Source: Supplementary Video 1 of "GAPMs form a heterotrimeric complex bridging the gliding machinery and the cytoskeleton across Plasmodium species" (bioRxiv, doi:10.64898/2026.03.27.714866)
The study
The authors tag GAPM2, a multi-span membrane protein of the inner membrane complex (flattened vesicles beneath the parasite's plasma membrane), and follow it through the life cycle of malaria parasites. GAPMs are thought to help link the gliding motor to the cytoskeleton. The study also uses pull-down mass spectrometry and cryo-EM of recombinant protein.

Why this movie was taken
It belongs to the description of GAPM2 during sexual development. It shows a Plasmodium berghei exflagellated male gamete, a cell that swims with a flagellum and does not rely on the gliding motor. The parasites carry GAPM2 fused to GFP at its C-terminus, expressed from its own locus, with no other treatment named. Green is GAPM2-GFP; blue is DNA (Hoechst). Single panel, 29 frames, 240 by 240 pixels. No clock or scale bar is visible in the two frames checked, and frame interval, time after activation and microscope are not stated for this movie.

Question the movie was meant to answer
Is GAPM2-GFP detectable in a free male gamete and, if so, where is it relative to the cell body and the DNA as the cell moves?

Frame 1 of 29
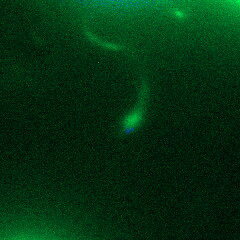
A Plasmodium male gamete is little more than a nucleus and a motile axoneme wrapped in plasma membrane. From other work, an activated male gametocyte replicates its DNA to about eight genome copies within minutes, assembles axonemes in its cytoplasm and releases up to eight gametes. Dynein-driven microtubule sliding bends the axoneme, so the gamete swims toward a female without the gliding motor that GAPMs are thought to anchor in invasive stages. The movie therefore asks whether GAPM2 persists in a cell that has no evident need for that motor, and where it sits.

GAPM2-GFP is already detectable here: it fills a swollen region at one end of the visible gamete and continues more weakly along the slender, curved body. Hoechst marks a small, compact patch of DNA beside this swelling, although a moving cell could shift between exposures if the channels were taken in sequence. A second curved, GFP-positive stretch nearby may be the rest of this gamete, bending through the focal plane, or another gamete. The diffuse glow at the field edges probably comes from out-of-focus parasites or host cells. The curvature fits a flexible flagellum, but one frame cannot show beating, and this resolution cannot separate membrane-bound GAPM2 from signal inside the cell.

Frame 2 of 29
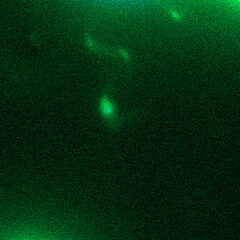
The gamete is actively moving: between these two frames its GAPM2-rich swelling shifts sideways by more than its own width and reorients, while the slender stretch that led away from it is no longer in view. Axoneme bending probably drives this, swinging part of the body out of the focal plane, although one interval cannot define a beat or separate swimming from drift.

Hoechst-stained DNA now lies within the GAPM2-GFP swelling, so the offset in frame 1 was probably movement between exposures, or a change in viewing angle, and not a real separation. The swelling may be where the nucleus widens the thin cell, giving more membrane or cytoplasm along the light path; its brightness therefore need not mean that GAPM2 is concentrated there.

The neighbouring GFP-positive stretch has also bent, now showing two brighter segments with a dim middle. That fits a flagellum crossing focus, but whether it belongs to this gamete remains unresolved.

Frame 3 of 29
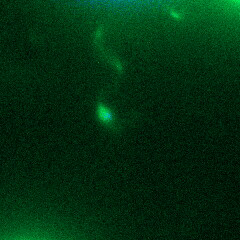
The gamete is bending along its length while its nucleus-bearing region moves much less. The GFP-positive stretch swings from a shallow arc into a steeper S-shaped curve, and its brighter near segment moves closer to the swelling, which itself shifts by only about half its length. This uneven motion suggests axoneme bending more than passive drift, although two positions cannot show whether a bend travelled along the flagellum or the whole stretch swung.

A faint trace of GAPM2-GFP now bridges most of the gap to the swelling, favouring one gamete over two neighbours. If so, GAPM2 extends along much of the slender body, with dim parts probably lying out of focus. A weak extension also continues beyond the swelling, so the nucleus may not sit at the very tip.

Hoechst-stained DNA again lies toward one side of the swelling, despite less movement this time. The earlier offset may therefore be partly real, with the nucleus beside the axoneme, though a delay between exposures remains possible.

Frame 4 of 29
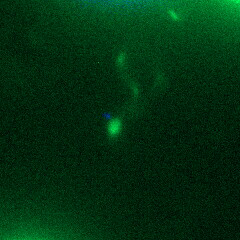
The gamete has moved along its length with the GAPM2-rich swelling in front. The swelling advances by about its own length, while the slender stretch behind it moves farther the same way and keeps its S-shaped bend. Out-of-focus parasites at the field edges hardly shift, so stage drift is unlikely. A beating axoneme probably drives this; body translation and a bend travelling toward the swelling could both contribute.

Faint GAPM2-GFP now curves from the slender stretch to the swelling, strengthening the case for one gamete labelled along much of its body. A dim patch off to the side could be another out-of-focus parasite or part of this one.

Hoechst-stained DNA lies just outside the swelling, almost exactly where it was in frame 3. A nucleus is unlikely to stay put while its cell moves on, so sequential exposure probably explains this, and I would withdraw frame 3's suggestion of a partly real offset.

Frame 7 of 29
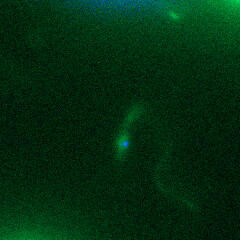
The gamete first flexes almost in place, then abruptly changes posture. Its nucleus-bearing region barely advances at first, while the slender stretch bends and straightens behind it. In the last interval that region moves about two-thirds of its length, and the old S-shaped stretch disappears. The body now tapers from the nucleus into a short, bent segment, as expected if dynein-driven axoneme bending swings the rest out of focus.

A long, faint GAPM2-GFP curve also appears to one side. It is probably this flagellum folded back on itself: the two visible stretches together are about as long as the whole gamete looked in frame 1. No visible link joins them, and bridging the gap would make the cell about 40% longer than it looked then, so a second gamete remains possible.

The swelling is dimmer and more elongated. Glow from stationary parasites has also faded, by much less, so bleaching adds to the dimming but cell orientation and focus probably cause most of it. GAPM2-GFP extends past the Hoechst-stained DNA in both directions. The DNA switched flanks while the swelling scarcely moved, so rolling of the cell or rapid wobble between exposures could explain its offset, and frame 4's simple forward-motion explanation is incomplete.

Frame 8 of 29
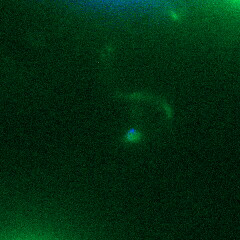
The gamete has flexed sharply out of its previous posture, with its slender part swinging much farther than its nucleus-bearing region. That region shifts by about two-thirds of its former length and changes from elongated to compact and rounded, probably because axoneme bending or rolling has tipped it towards the viewing axis. This is more likely than a real contraction of the cell.

A GAPM2-GFP-positive arc now spans the side towards which the body tapered in frame 7, away from the free nuclear tip. A fainter patch lies farther out, past one end of the arc, while the long, faint curve on the other side has gone. All three fit one flagellum swept from one side of the nucleus to the other and weaving through focus. A very weak haze between arc and swelling hints at a link, but a second gamete remains possible.

Hoechst-stained DNA has moved to the edge facing the arc, with weaker signal down one flank. It now lies on the side towards which the swelling moved, unlike the lag in frame 4, so rolling or back-and-forth wobble fits better than a simple exposure delay. GAPM2-GFP still surrounds only part of the DNA in this view.

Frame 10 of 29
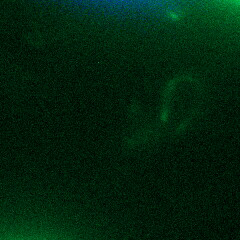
The gamete keeps its nucleus-bearing region almost in place while the slender part bends strongly, then that region also changes posture or leaves focus. At first the swelling scarcely shifts, and the GAPM2-GFP arc becomes S-shaped because its far end swings while the end nearest the swelling's level holds still. That uneven motion fits active axoneme bending better than drift. The arc then curls into a hook, with a faint segment opposite suggesting a nearly closed loop.

In the last step, a dim, elongated GAPM2-GFP band pointing toward the hook replaces the compact swelling. This favours one continuous gamete, but a gap remains and a second gamete is still possible. Hoechst-stained DNA fades and then disappears, most likely because the nucleus left the focal plane; the diffuse Hoechst glow at the field edge persists, and nothing suggests DNA loss. GAPM2-GFP remains visible along slender stretches without detectable DNA.

The weak haze I read in frame 8 as a possible link stays put while the arc moves away, so it is poor evidence for a connection.

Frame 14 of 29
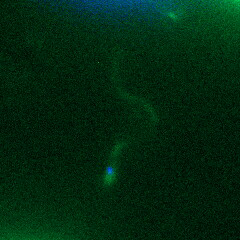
The gamete swings its slender body from one side of the nucleus-bearing region to the other, then largely holds that posture while the nuclear end creeps forward. After an almost unfocused moment, the GAPM2-rich swelling returns elongated, with an arc of flagellum on one side in a fold much like frame 7's. That arc then flips across as the nuclear end jumps forward by about its own length, probably through axoneme bending and rolling, and finally its far end opens into a long S-shape.

Swelling, nearby bend and distant curve now follow one smooth wave, with only a dim gap where the body probably leaves focus. This makes one gamete much likelier than two. The wave is also the longest run of gamete traced so far, roughly a quarter longer than in frame 1, so earlier views probably caught only parts of the cell. GAPM2-GFP thus appears to extend along most of the cell, brightest around the nucleus.

Hoechst-stained DNA reappears, supporting focus loss in frame 10. It lies well behind the swelling during fast displacement, then at its leading edge, and finally within it. So variable an offset suggests sequential exposure of a wobbling cell, not a detached nucleus.

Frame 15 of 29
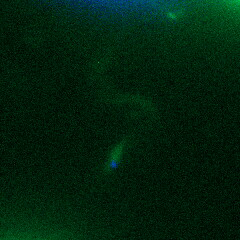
The gamete pulls its nuclear end back toward its flagellum while the bends behind it deepen, so frame 14's forward creep was at least partly one phase of a back-and-forth movement. The tip retreats by roughly the length of the bright swelling. The curved segment next to it straightens, and the middle of the slender body swings into a broader, sharper hook. Such coupled changes fit axoneme bending with recoil of the nuclear end, but one interval cannot show which way a bend travels.

GAPM2-GFP now tapers from the nuclear region into a faint trail toward the hook, further supporting one labelled gamete. The far flagellum looks dimmer and broader, probably because it left focus or moved during exposure, not because GAPM2 was lost.

Hoechst-stained DNA shifts less than the swelling and now sits toward its free end, with weak GAPM2-GFP beyond it. Trailing the movement again fits DNA being imaged slightly before GFP, although frame 8 did not follow that pattern.

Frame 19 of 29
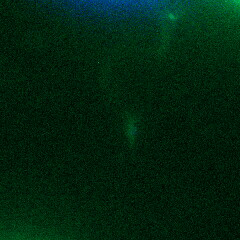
The gamete flattens its deep flagellar hook into a shallow S, then tips its nuclear end out of focus and brings it back nearer the far flagellum. The main bend shifts slightly toward the nucleus as it flattens, which fits a bend travelling along the axoneme, though simple unbending could look similar. The nuclear end then slows, moving little in the last step.

GAPM2-GFP briefly traces an almost unbroken curve from the nuclear end to the far flagellum, the strongest evidence yet for one gamete labelled along most of its length. The mid-flagellum then outshines the nuclear region, so frame 14's "brightest around the nucleus" probably reflects focus and thickness rather than enrichment. GFP glow from stationary parasites has faded by a third or more since frame 1, so bleaching also dims these views.

Hoechst-stained DNA vanishes, returns inside the swelling with GAPM2-GFP on both sides, then dims as the swelling blurs, as expected for a nucleus crossing focus.

A new GAPM2-GFP-positive segment appears first as a detached dash level with the gamete's visible end, then as a strand reaching the stationary bright spot. No link is visible, so another flagellum is possible. Yet this gamete now looks shorter than in frame 14, and segment plus gap would supply almost exactly the missing length, so its own looping far end is the better guess.

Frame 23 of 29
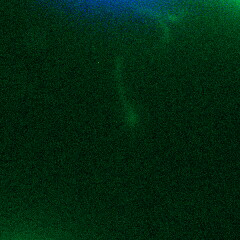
The gamete brings its slender body back into focus beside the nuclear end, then relaxes a gentle S into a nearly straight, slightly bowed shape. GAPM2-GFP runs almost unbroken from the nuclear end along this stretch over several frames, but the stretch shortens from rather over half of frame 14's length to about 40% of it. The nuclear end retreats by roughly half the swelling's length while the visible far limit shifts little. Straightening should lengthen a flagellum in view, so the cell is probably tilting, with a growing part of it out of focus. The changes after refocusing are small, suggesting a gentler phase of axoneme bending, though without a frame interval I cannot give a beat rate.

Hoechst-stained DNA fades to at most a trace while the GAPM2-rich swelling remains and rounds up, probably because the nucleus is out of focus.

The separate GAPM2-GFP segment bends from a short strand into a hook reaching toward the Hoechst haze. It lengthens as the gamete's visible body shortens, and body, gap and hook together stay close to frame 14's full length. That favours the hook being the far part of this same flagellum, looping through an out-of-focus stretch. A second flagellum remains possible, because the gap shows no clear link.

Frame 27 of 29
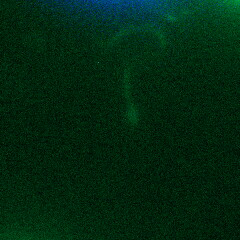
The gamete keeps its nuclear end almost still while its slender body swings sideways, bows and then straightens. With one end nearly fixed, this fits low-amplitude axoneme bending better than swimming. GAPM2-GFP along the body briefly dims and breaks near the swelling before becoming continuous again, so that gap was probably a change of focus.

The neighbouring GAPM2-GFP-positive hook opens steadily into a broad arch. One limb stays nearly in place while the other emerges from the Hoechst haze and sweeps past this gamete's visible far limit without joining it. The arch lengthens while the gamete's visible body shortens further, and body, gap and arch still add up to about frame 14's length. The simplest reading is one long flagellum: the still limb is where it re-enters focus, and the sweeping limb is its free tip. A second flagellum that happens to make up the difference cannot be excluded, because the out-of-focus stretch is not seen.

Hoechst-stained DNA remains at most a trace in the swelling, although GAPM2-GFP there is still clear. The Hoechst haze nearby has not faded, so general Hoechst bleaching is a poor explanation, and a small nucleus lying out of focus within a thicker swelling fits better.

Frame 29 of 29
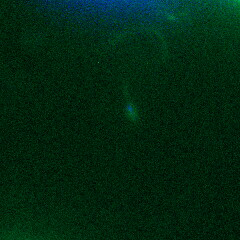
The gamete tilts its nucleus into focus as its slender body drops out, while the nuclear end shifts only slightly toward the flagellum. Hoechst-stained DNA reappears and then becomes clearer, just as GAPM2-GFP along the body fades to a short, faint stub. This opposite change fits a pivot or roll, probably driven by axoneme bending, better than any loss of GAPM2.

With the cell moving little, the DNA lies within the swelling, strongest toward the flagellum and one flank, and GAPM2-GFP extends past it to the free tip. The DNA spans only about a third of the swelling's length, so the swelling is more than the DNA-containing region and probably holds extra membrane or cytoplasm. The neighbouring arch dims and one limb lengthens slightly, still with no visible join. It probably remains the far part of this gamete, although a second flagellum is possible.

Overall, GAPM2-GFP is detectable in the free male gamete, around the nucleus and along much of the slender body. Its persistence does not show that it helps the cell swim, and membrane and internal pools remain unresolved.

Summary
A Plasmodium male gamete swims by bending its axoneme, which other work attributes to dynein-driven microtubule sliding. It does not need the gliding motor that GAPMs are thought to help anchor. Here GAPM2-GFP marks a nucleus-bearing swelling at one end and a slender flagellar body. With no clock, times are frame numbers only.

In frames 1–4 the nuclear end shifts repeatedly while the body bends into an S. Through frames 7–10 the body folds back, swings across and curls into a hook, and the nucleus leaves focus. By frame 14 the body has folded and flipped across again, and almost its full length can be traced. In frames 14–19 its bends deepen and then flatten while the nuclear end recoils. In frames 19–27 the movement becomes gentler and the nuclear end is nearly still. The visible body shortens while a GAPM2-positive segment beside it opens into an arch. In frames 28–29 the nucleus returns to focus as the nearby flagellum fades. Despite vigorous bending, the nuclear end finishes close to where it started.

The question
Partly answered. GAPM2-GFP is detectable in the free gamete from frame 1, within the limit that no untagged control is shown. It surrounds or extends past the nucleus (frames 2, 18–19 and 29) and runs along most of the slender body (frames 14 and 16–17). Frame 29 is the best view of the DNA, because the cell is moving little and the DNA lies inside the swelling. The separation in frame 4 probably reflects movement between exposures. Brightness depends strongly on focus and thickness, and GFP from stationary parasites falls to between about a quarter and a half of its starting level, probably by bleaching. Enrichment around the nucleus and any late loss of GAPM2 are therefore unproven. The movie cannot tell plasma membrane from internal membrane or cytoplasm, or show whether GAPM2 aids swimming.

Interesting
First, the gamete bends strongly but makes little net progress, and movement weakens later: the nuclear end's typical step falls from over half the swelling's length to a small fraction of it. Free male gametes are known to have fast and slow beats, about five and one per second (PMC4150949), so this could be a switch of beat. The cell might instead be tethered, short of energy or damaged by light. I am fairly sure of the pattern, but not of the cause. Timed, low-light recordings of tagged and untagged gametes would test this.

Second, GAPM2 extends along a flagellum that does not rely on gliding. It could have a second role at the membrane, or simply be carried over from the gametocyte. I am confident of the distribution, but function is a guess. Electron microscopy shows the nucleus of free gametes coiled along the axoneme (PMC10719364), whereas here a compact patch of DNA sits in a larger terminal swelling, which may hold spare cytoplasm or membrane. Immunoelectron or expansion microscopy with membrane and tubulin markers would place GAPM2; depleting it after gametocytes form would test function.

Third, the late arch is probably the far half of this same gamete, looping through an out-of-focus stretch. It appears only as the visible body shortens, and body, gap and arch together stay within about a tenth of frame 14's length. Its nearly fixed limb could then mark a bend held in place, perhaps by contact with a neighbouring cell. Confidence is moderate for one cell and low for contact, because no join is seen and a second flagellum is possible. Fast volumetric imaging with DNA and membrane markers would settle both.

